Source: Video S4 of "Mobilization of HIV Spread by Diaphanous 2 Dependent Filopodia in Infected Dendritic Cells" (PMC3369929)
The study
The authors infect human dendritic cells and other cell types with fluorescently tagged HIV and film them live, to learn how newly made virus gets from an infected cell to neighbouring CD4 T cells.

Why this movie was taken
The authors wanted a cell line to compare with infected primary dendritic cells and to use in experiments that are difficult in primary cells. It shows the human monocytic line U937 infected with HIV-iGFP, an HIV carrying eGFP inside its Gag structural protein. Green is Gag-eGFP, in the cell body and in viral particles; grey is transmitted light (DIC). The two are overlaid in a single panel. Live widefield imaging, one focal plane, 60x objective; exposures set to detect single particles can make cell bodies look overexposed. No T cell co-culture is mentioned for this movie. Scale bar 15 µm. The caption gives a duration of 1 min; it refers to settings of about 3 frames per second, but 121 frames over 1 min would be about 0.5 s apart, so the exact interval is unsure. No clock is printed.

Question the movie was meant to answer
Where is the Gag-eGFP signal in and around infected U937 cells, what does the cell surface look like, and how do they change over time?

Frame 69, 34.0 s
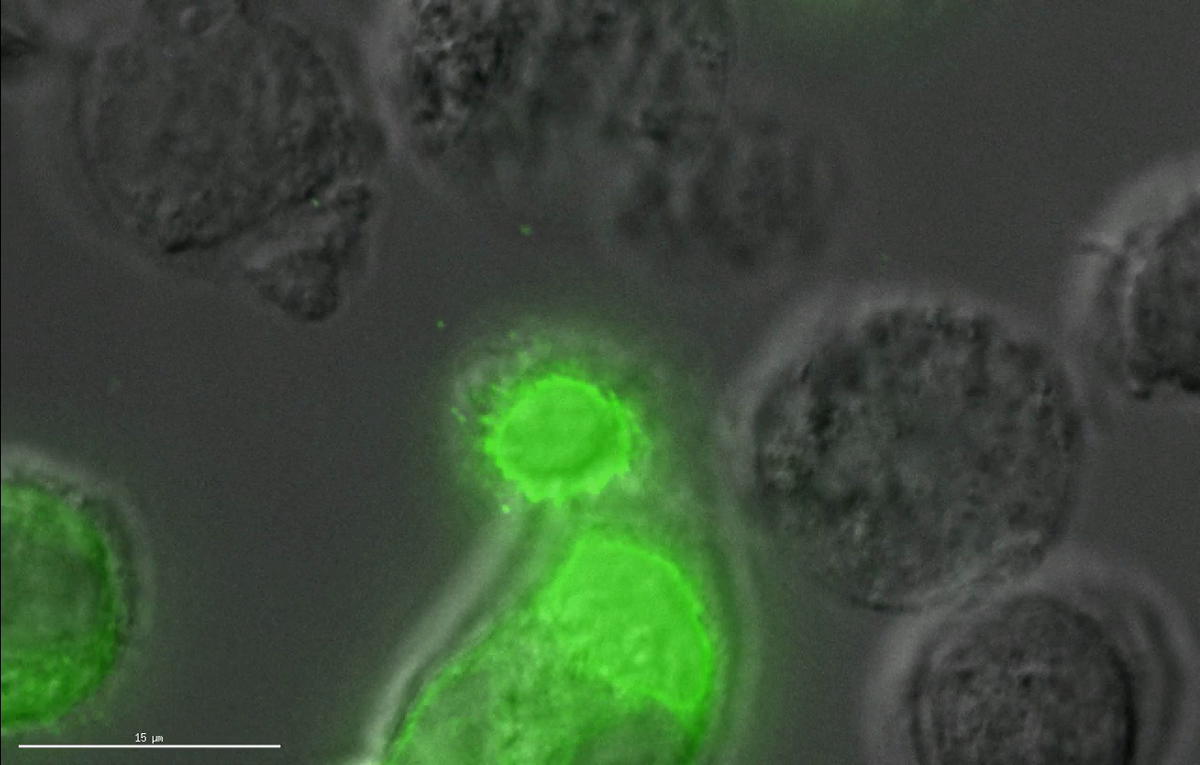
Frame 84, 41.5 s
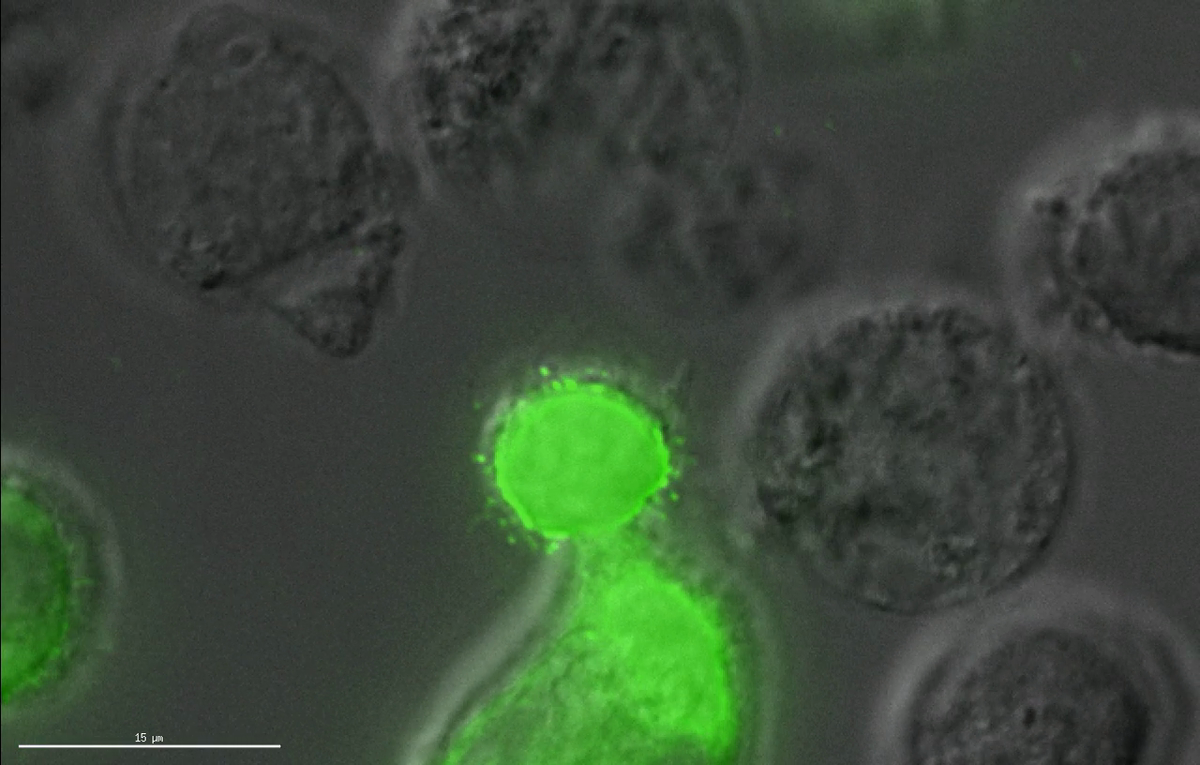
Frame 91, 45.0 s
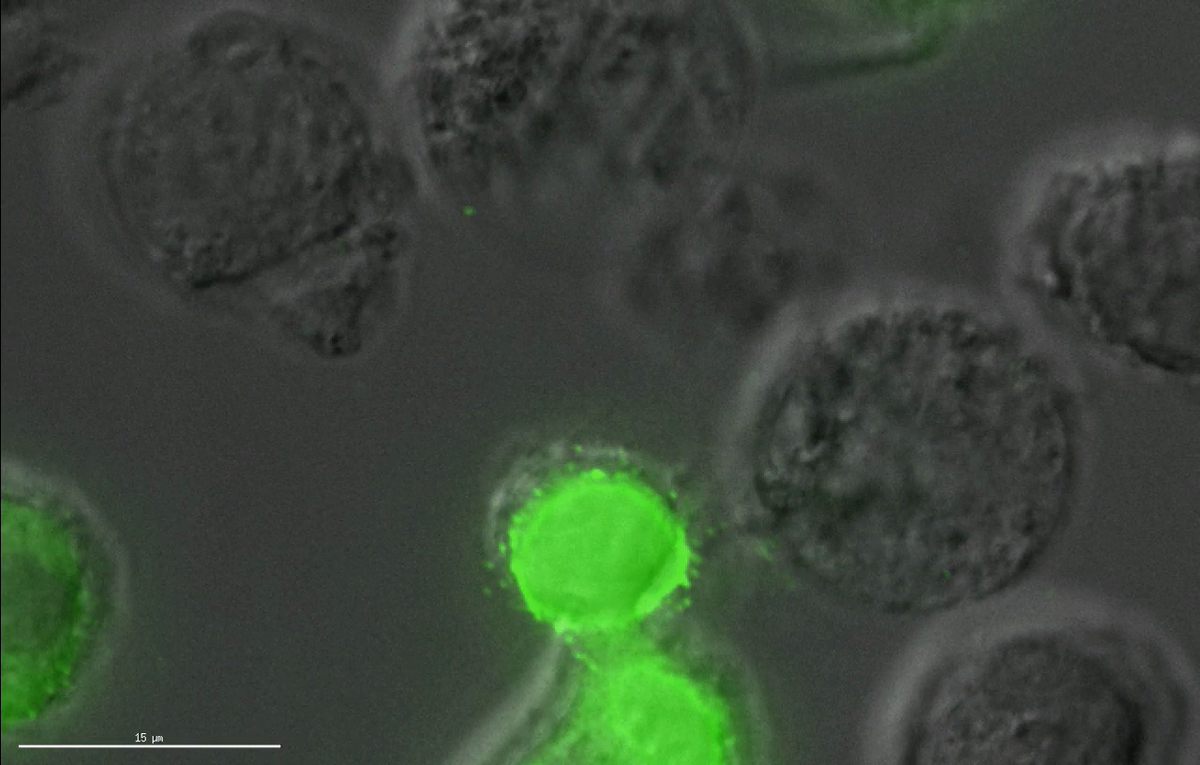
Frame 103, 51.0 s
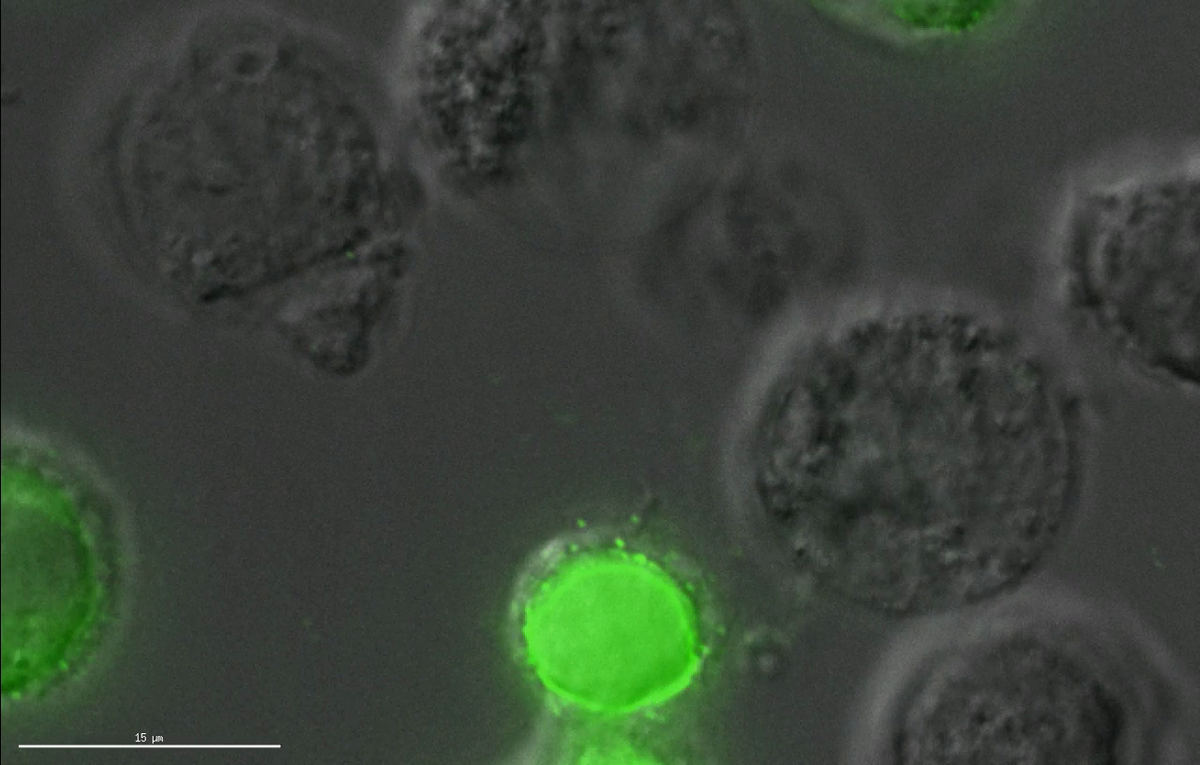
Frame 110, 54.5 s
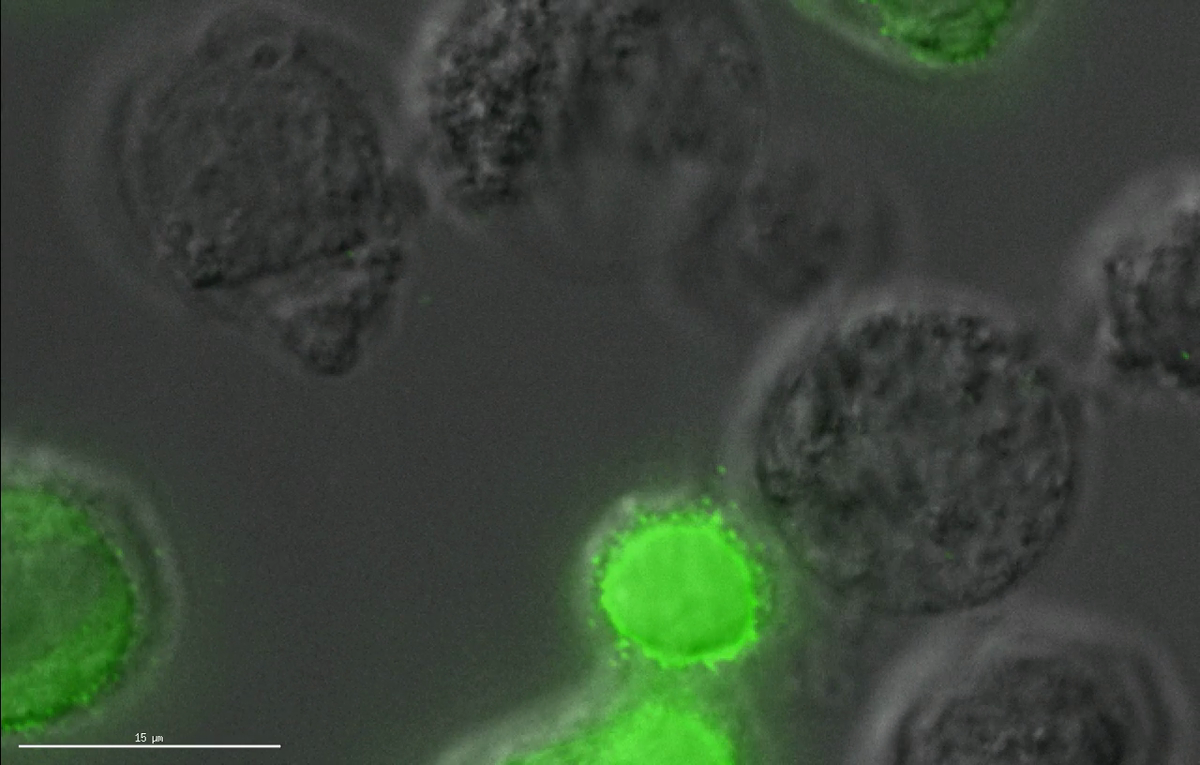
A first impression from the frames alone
Gag puncta form a stand-off halo 1–2 µm outside the Gag-filled core, with Gag-poor surface membrane between. Seen: from about 34 s on, discrete puncta ring much of the body, separated from its bright rim by a filmy fringe with little Gag. They move with the body through several-micron shifts, including at the 57–59 s apposition with a neighbour. Outlying puncta stand 2–3 µm out at 49.5–54.5 s, one beside a fine process. Established: Gag assembles at the plasma membrane, and virions on filopodia have been described in infected dendritic cells. Inference: particles are carried at or near the ends of thin projections whose shafts hold little Gag. The shafts would then be carriers, not extensions of the Gag-filled cytoplasm. Spacing this regular would not be expected from particles settling at random. Not every punctum has a visible stalk.

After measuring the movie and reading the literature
Virus dots ring an infected monocyte's rounded protrusion
In one infected monocyte, bright HIV Gag dots lie up to about 2 micrometres outside a Gag-filled lobe and move with it for a second or two, which fits the short virus-tipped filopodia the authors describe, although no stalks under the dots could be measured here.

The test that the 'carried on stalks' reading most needs came out negative. Under 146 detections of dots 0.9-3 µm out, radial lines were no commoner than chance: 13% in grey and 15% in green, against 11%. The filter does find the one process visible by eye in frames 98-102, so thin stalks may lie below what this movie resolves, but it gives no support for them.

What is seen is this. In one infected U937 cell a rounded, Gag-filled lobe is joined by a neck to a larger body, and small Gag dots surround much of it. About eight dots per frame lie outside the lobe's half-maximum edge, usually separated from it by a dip in green, and they become very rare beyond about 2.6 µm. A transmitted-light fringe peaks about 0.5 µm out. The dots move with the lobe: between neighbouring frames 57% re-match in its frame against 15% in the image frame or a rotated null, and 35 of 168 tracks last three or more frames against 6.6 expected. Most are lost within a second or two. Two outliers held their bearing for six to eight frames at 1.7-2.7 µm.

Three further parts of the first reading fail. The dots are present from the first seconds. Distances decline continuously, with only a third of the clearly separated dots at 1-2 µm. Spacing is no more regular than random.

Virus on short filopodia remains the best explanation, at about 70%, mainly because the source paper shows it in other cells: Gag at the ends of F-actin shafts, an immature particle on a projection by electron microscopy, and a similar ring on short actin stalks in Diaph2-knockdown U937 cells. Of four other Gag movies opened, one, a knockdown dendritic cell, shows the ring clearly. Tethered released virions, or dots on ruffles, would also fit this movie. Mechanism, bud state and tip position are untested here.

The nearest paper is the source itself. It captions this movie as viral filopodia on U937, says they are capped with HIV, and cites it for polarised filopodia. The next, PMC8777837, found buds at both tips and sides of short filopodia in Diaph2-depleted U937, and notes that fluorescence could not resolve actin structures close to the membrane. What is left is a set of numbers for one lobe of one cell, including a rough density of 3.0 against 0.36 dots per 10 µm on the main body, which brightness and focus could partly explain.

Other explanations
1) Released virions held near the surface by tethers (for example tetherin) or stuck to microvilli: about 18%. For: co-movement and short persistence fit equally, and no stalk signal is found. Against: the paper's dye, antibody and TEM data show immature, membrane-continuous particles on filopodia, but in other cells; single tethers reaching 2 µm would be unusual (established knowledge), so chains or microvilli would be needed. 
2) Puncta on ruffles or thin veils rather than finger-like stalks: about 9%. For: filmy fringe on the upper left, no stalk signal. Against: puncta occur around much of the lobe; a fine process is seen. May coexist.
3) Puncta on the rounded surface out of focus: about 2%. For: apparent core size and focus change. Against: sharp dots 1.7-2.7 µm beyond a sharp core edge, frames 103-110.
4) Free or randomly settled particles: about 1% for the halo as a whole. For: spacing is random. Against: steep fall with distance and body-frame tracking. A few free particles pass by.
5) Overexposure or compression: does not make the puncta, but makes the core edge and the 'Gag-poor' gap approximate; the jagged core-edge line in the grey channel looks like colour compression.

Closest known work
PMC3369929 (opened; source and nearest): same movie, same reading; differs in measuring VF averaging 8-10 µm, with the short ring shown for Diaph2 knockdown. 
PMC8777837 (opened in passages): Diaph2-depleted U937 carry abundant 1-3 µm filopodia, and FIB-SEM shows HIV buds at tips AND sides. Similar architecture; differs in being depleted. It says fluorescence alone could not resolve F-actin structures close to the membrane, which fits our negative stalk test. 
Not opened, search abstract only: PMC2991257 (cryo-ET of HIV budding sites; whether it is the source's ref. 47 was not verified); PMC2965768 (Gag at the uropod of polarised T cells); PMC2816691 (tetherin bridges virions to the membrane). 
Left as new after these: only numbers for one lobe (distances, co-movement, a rough local density).

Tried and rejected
Stalk signal under dots: negative, 13% grey and 15% green against 11% chance, n=146 detections from repeated frames, so not independent; positive control found the visible process in frames 98-102 but was near background by 104-105. Onset at 34 s: rejected. Regular spacing: rejected (frames 1-40 CV 0.86 against 0.80, also not regular). Discrete 1-2 µm shell: rejected for frames 69-121; early frames do have a maximum at 0.6-1.0 µm. Long-term identity: 133 of 168 tracks last under 3 frames; in frames 1-68, 193 of 244. First fixed-threshold segmentation took in glow, replaced by a per-angle half-maximum edge. Left-cell density from a guessed centre repeated with a mask, still approximate. S13 calibration assumes a 15 µm bar; its frames repeat in pairs.

